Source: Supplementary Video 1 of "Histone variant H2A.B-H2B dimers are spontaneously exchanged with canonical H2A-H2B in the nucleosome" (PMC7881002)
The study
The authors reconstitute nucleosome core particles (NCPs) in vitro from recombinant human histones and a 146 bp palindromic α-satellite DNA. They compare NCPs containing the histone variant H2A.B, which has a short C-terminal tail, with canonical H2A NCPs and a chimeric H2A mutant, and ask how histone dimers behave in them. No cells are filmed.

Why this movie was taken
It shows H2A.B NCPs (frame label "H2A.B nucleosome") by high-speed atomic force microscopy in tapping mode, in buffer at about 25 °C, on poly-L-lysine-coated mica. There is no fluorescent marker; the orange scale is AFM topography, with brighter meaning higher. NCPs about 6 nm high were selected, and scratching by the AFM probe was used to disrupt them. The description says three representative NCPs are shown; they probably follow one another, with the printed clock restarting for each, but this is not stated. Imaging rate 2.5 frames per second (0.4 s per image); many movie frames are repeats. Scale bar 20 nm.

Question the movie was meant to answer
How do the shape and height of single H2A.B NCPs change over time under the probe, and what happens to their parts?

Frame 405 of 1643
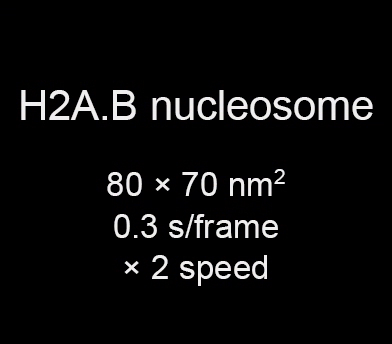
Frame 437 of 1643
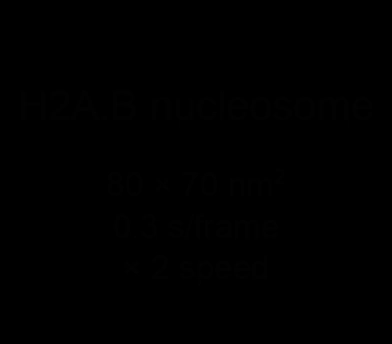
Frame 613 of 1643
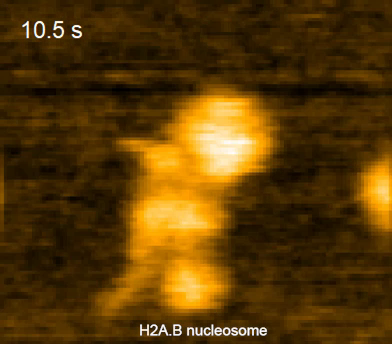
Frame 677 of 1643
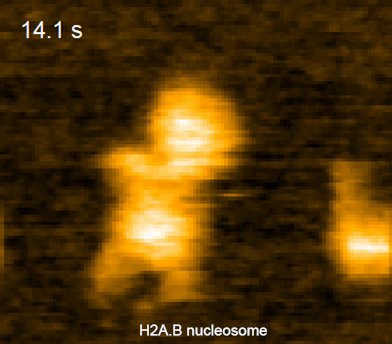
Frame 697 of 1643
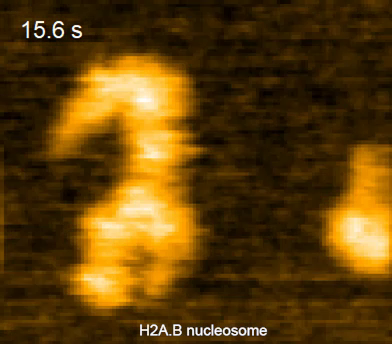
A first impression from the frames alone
A histone-sized lobe changes DNA arms within one image, at least twice. The frames show a lobe near the end of one arm at 8.7 s. At 10.5 s it is on the other arm and the first arm is thin and low. It is back on the first arm by 12.9 s and on the other again at 13.2 s, about 16 nm away. No intermediate position through the body is caught in 0.3 s. Weak H2A.B-H2B docking to H3-H4 makes a mobile dimer plausible. Inference: the dimer transfers directly between nearby DNA arms as well as sliding along one. Arms crossing or swinging between images is the main alternative, and a lobe in this recording does swing visibly around its body at 33.9-35.4 s.

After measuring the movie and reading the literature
A histone lump changes DNA arm between images
In two partly opened nucleosomes a lump about the size of a small histone unit is on one loose DNA arm and, one image later, on the other (three events in all); the lump itself probably crossed, but the movies cannot show how.

What cannot be tested comes first: arms and histones carry no labels and images are 0.3-0.4 s apart, so neither the lobe's identity nor its route is shown.

When an H2A.B nucleosome opens, its DNA ends hang loose and lumps thought to be H2A.B-H2B dimers sit on them. Can one lump change arm?

In recording two the lower particle has a body and two downward arms. I removed repeated frames, inverted the colour scale and tracked body, arms and lobe. The lobe is left in 6 of 6 images from 8.7 to 10.2 s, right at 10.5 s, and left again at 13.2 s. Lobe size is similar on both sides. So there are two side changes, as claimed, but the reader reversed the sides at 12.9 and 13.2 s. A clear right tip lobe is present in only 4 of 9 right-period images; in others it is weak or near the body, and at 14.1 s it is gone while the body is tallest. Passage through the body is therefore real at other times.

The main doubt is that the arms swapped. In open images the bare left arm is long (18-22 nm, 9 of 9) and the bare right arm short (10-16 nm, three images), which favours a moving lobe. But ring images beside both switches read 16-20 nm on the right, and at 14.1 s the arms are nearly equal. The first switch also coincides with the neighbour's collapse from 5.0 to 2.7 nm. I hold arm change here at about even odds.

The stronger case is one event in Video 3, the chimera with the H2A.B tail. The second particle has a long right and a short left arm. The lobe is on the right in 10 of 10 measured images to 3.6 s and on the left in 11 of 11 from 4.0 s; body height is unchanged and the arms do not cross. Stray blobs nearby leave replacement possible. In another particle a lobe lies off the DNA and a lobe later returns to an arm, so a surface hop is a live route. Canonical H2A was only sampled and is no fair control.

The source paper's AFM figures and the passages read show lasting dimers and dwell times, not arm changes. The nearest paper, PMC10823521, shows ejected dimers rebinding core or arm and sliding. What remains new is small: three candidate arm changes in two particles, mechanism untested.

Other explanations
Percentages are for Video 1 unless stated.
1. Arm swing or crossing (about 25%; Video 3 about 10%). For: lobe-to-body distance is nearly constant (about 13.5-15.4 nm, arithmetic); ring images at both switches; arms nearly equal at f673. Against: long left and short right bare arms in open images; uncrossed arms in Video 3.
2. Two dimers, one sliding in as the other slides out, or one dimer passing through the body within one image (about 15%). For: a nucleosome can hold two dimers; f673 has a taller body and no tip lobe; body reads 2.64 nm at f619 and f637 when the tip lobe is weak or close. Against: body height is steady at both switches and in Video 3.
3. Different histone material: a dimer shed by the upper particle at 10.5 s, or a stray blob, takes one arm as the first lobe leaves (about 7%; Video 3 about 12%). For: timing of the collapse; stray blobs in Video 3. Against: needs a matched loss in the same image; no collapse at 13.2 s.
4. Hop over the poly-lysine surface, perhaps pushed by the probe: a route inside the best explanation, not excluded. For: in Video 3 particle 1 a lobe lies off the DNA on and off from 15.6 s and a lobe is on the left arm at 24.4 s. Against: no free lobe is seen in the switch images.
5. Display or repeated-frame artefact (about 3%). Contrast changes at the first switch only; repeats were removed.

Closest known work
Nearest opened: PMC10823521 (by keyword), HS-AFM of canonical nucleosomes, hexasomes and chromatosomes. Same: a dimer leaves the core, rebinds the core, or briefly touches the surface, then reattaches to one DNA arm and slides. Differs: no lobe leaving one arm for the other in the passages read, and no H2A.B. What is left as new: an arm-to-arm change within one particle, 3 events.
PMC10406861 (opened by keyword): three-colour FRET shows H2A-H2B exchange between nucleosomes, with unwrapped DNA proposed as acceptor. Differs: between particles and inferred, not imaged.
PMC7881002 (source, opened): open form and long dwell; no arm change.
PMC4402528 (not opened, abstract): sliding, hopping and intersegment transfer of lac repressor.
PMC12264295 (not opened, abstract): H2A.B-H2B release during transcription.

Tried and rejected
Contrast jump as the cause: rejected, lobe and lower-body heights stay similar after rescaling and the second switch has no jump. Arm swing by bare-arm reach: only weakly disfavoured in Video 1, since ring images and f673 do not separate the arms. Extents before about f523 were not used, as the neighbour pulled the body estimate. Lower-particle volume (474-869 nm3) varied too much to count dimers. Video 3 particle 1: lobe mostly on the left arm or off DNA, not counted. Video 3 particle 2 at 17.2 s: a lobe arrives on the right tip while another stays left, an arrival and not a swap; two lobes also appear on the left arm at f496. Video 3 particle 3 was seen only on the contact sheet. Recordings one and three of Video 1 were not searched, so no rate can be given.

